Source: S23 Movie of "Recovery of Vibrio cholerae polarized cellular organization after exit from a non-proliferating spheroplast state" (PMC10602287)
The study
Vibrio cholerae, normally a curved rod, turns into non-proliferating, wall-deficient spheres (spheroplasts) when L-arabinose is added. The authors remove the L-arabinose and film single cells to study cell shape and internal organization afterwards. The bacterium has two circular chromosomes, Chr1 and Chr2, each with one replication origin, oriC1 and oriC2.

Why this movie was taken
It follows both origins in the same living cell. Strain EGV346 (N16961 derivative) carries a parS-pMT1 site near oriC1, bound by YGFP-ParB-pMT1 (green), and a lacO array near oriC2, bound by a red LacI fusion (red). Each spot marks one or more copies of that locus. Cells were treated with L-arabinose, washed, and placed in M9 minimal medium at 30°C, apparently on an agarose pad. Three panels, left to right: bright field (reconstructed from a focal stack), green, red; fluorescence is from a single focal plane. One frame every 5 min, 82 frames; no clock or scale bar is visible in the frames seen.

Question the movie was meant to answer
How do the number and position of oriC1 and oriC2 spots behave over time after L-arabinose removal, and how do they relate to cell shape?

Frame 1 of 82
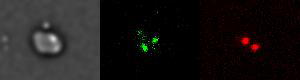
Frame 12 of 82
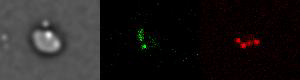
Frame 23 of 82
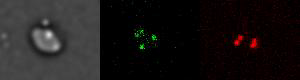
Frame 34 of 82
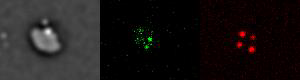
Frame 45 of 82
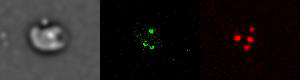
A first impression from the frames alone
A single refractile body persists all movie and stays near the site where the hollow forms. The notes never explain this feature. One very bright spot lies at the flank that later flattens and caves in. It sits near the concave vertex of the C (frames 38-45), at the waist (49-52), then along the inner side of the hollow or pocket (61-82). It stretches into a bar at frames 58-60, just as the first hollow fades. It stays single while origin foci rise from about two to about a dozen, and it ends in the larger part. In frame 82 neighbouring foci of both origins lie around it, with none clearly on it. It could be a storage granule (V. cholerae is known to make polyphosphate granules), a protein or membrane aggregate, or light focused by a curved cytoplasm-periplasm interface. If it marks that interface, it predicted the pocket site about 3 h in advance.

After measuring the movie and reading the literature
Bright body in recovering cholera cell, no landmark
A bright, granule-like body is visible throughout one recovering cholera cell, but its position did not predict where the pocket forms in any of the three cells tested, and two further cells formed a pocket without a comparable body.

When arabinose is removed, V. cholerae spheroplasts dispose of surplus periplasm, seen as a dark hollow in bright field, and then regrow. The first reader noticed a bright body in the S23 cell and asked whether it marks, hours ahead, where the hollow will form.

Two tests that would settle its nature could not be run: there is no stain or mutant, and the raw focal stack is not published with the movie. So what follows is about position and persistence only.

The body is there in 82 of 82 frames, at 2.2-3.3 times median cell contrast, without jumps. It is also visible, unlabelled, in Fig 4B, which shows this cell. 'Single' is too strong, because a fainter patch accompanies it early.

It does not predict the pocket, in 0 of 3 testable cells. In S23 it sits at about 65 degrees and the hollow opens near 0. In S5 the bright cap lies about 90-125 degrees from the labelled periplasmic crescent until frame 49. In S3 the spot is beside, then opposite the crescent, though its identity through the dim middle frames is unproven. Two of five other movies, S1 and S13, form pockets with no comparable spot. The existing crescent of periplasm foretells the pocket, as the authors say.

I first thought the bodies ended up gathered at the pocket. A proper comparison did not support it: in S5 and S3 a quarter to more than half of the deep interior is usually nearer the periplasm than the spot is. Only in S23 is it fairly close (13-29%).

What is it? In S5, one of two spots crosses the cell interior, which light bent by one curved surface would not do. In S23 oriC2 foci keep away from it (0 of 23 rotated positions as far), but oriC1 foci do not clearly do so (5 of 23). S25 shows that cell corners alone can look bright, and the S23 body never leaves the outer cytoplasm. I therefore favour a dense inclusion at about 60%, with a lens effect at about 30%. That it is passive and pushed out by DNA is inferred from E. coli aggregates (PMC3636022). Protein, polyphosphate and membrane remain equally untested.

The result is a real but ordinary feature, visible yet not described in the text read, and not a landmark.

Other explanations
1. Light focused by a curved cytoplasm-periplasm interface or cell corner: about 30% for the S23 spot. For: it lies 4-10 px from the edge, follows the concavity, and S25 corners reach 1.85-2.57 times. Against: S5's spot crosses the interior; S1 and S13 form curved interfaces with weaker maxima (median 1.42 and 1.72 times against 2.80 in S23). S13 reaches 2.16 in single frames, so the ranges overlap with S3 and S25.
2. Reconstruction or display artefact: 5%. For: BF is computed and contrast fluctuates. Against: continuous track; also in Fig 4B.
3. Landmark for the pocket: 3%. Against: 60 deg mismatch in S23; about 90-125 deg from the crescent to frame 49 in S5; wandering in S3; absent in S1 and S13. Even late proximity is ordinary outside S23: 22-53% of deep interior pixels are nearer the periplasm than the spot in S5 frames 57-80, and 48-87% in S3 frames 50-64.
4. Condensed nucleoid: 2%; oriC2 foci avoid it.

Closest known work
Nearest opened: PMC3636022 (passages): tagged protein aggregates in E. coli rods diffuse passively and are confined to nucleoid-free space. Same: a long-lived body apparently away from DNA. Differs: rods, identified protein. Left as new: only an unlabelled bright-field example in recovering V. cholerae spheroplasts. PMC10602287 (opened): same cell, body visible but not described; pocket site explained by the crescent. It also reports two static HubP foci never at the periplasmic excess, an actual position marker that avoids the pocket. PMC6479200 (opened, passages): dormant V. cholerae cells are devoid of storage granules; different state, weakly against the granule option. Not opened: PMC5966378 (DnaK complexes and nucleoid occlusion), PMC9239181 (polyphosphate granules in P. aeruginosa), PMC4401780 (V. cholerae spheres after antibiotics). Seven searches found no paper on bright-field inclusions in these spheroplasts.

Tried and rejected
Saturation as cause. Body direction as pocket predictor (0 of 3 cells). Gathering of the spot at the pocket neck: proposed in my first draft, not supported in S3 or S5 by the interior-pixel null. Avoidance by both origins: holds for oriC2 only. Dark-halo asymmetry as hidden periplasm in S23: no clear peak toward the pocket. Strict singleness. Panel misregistration. First hollow-detection script failed and was rewritten.

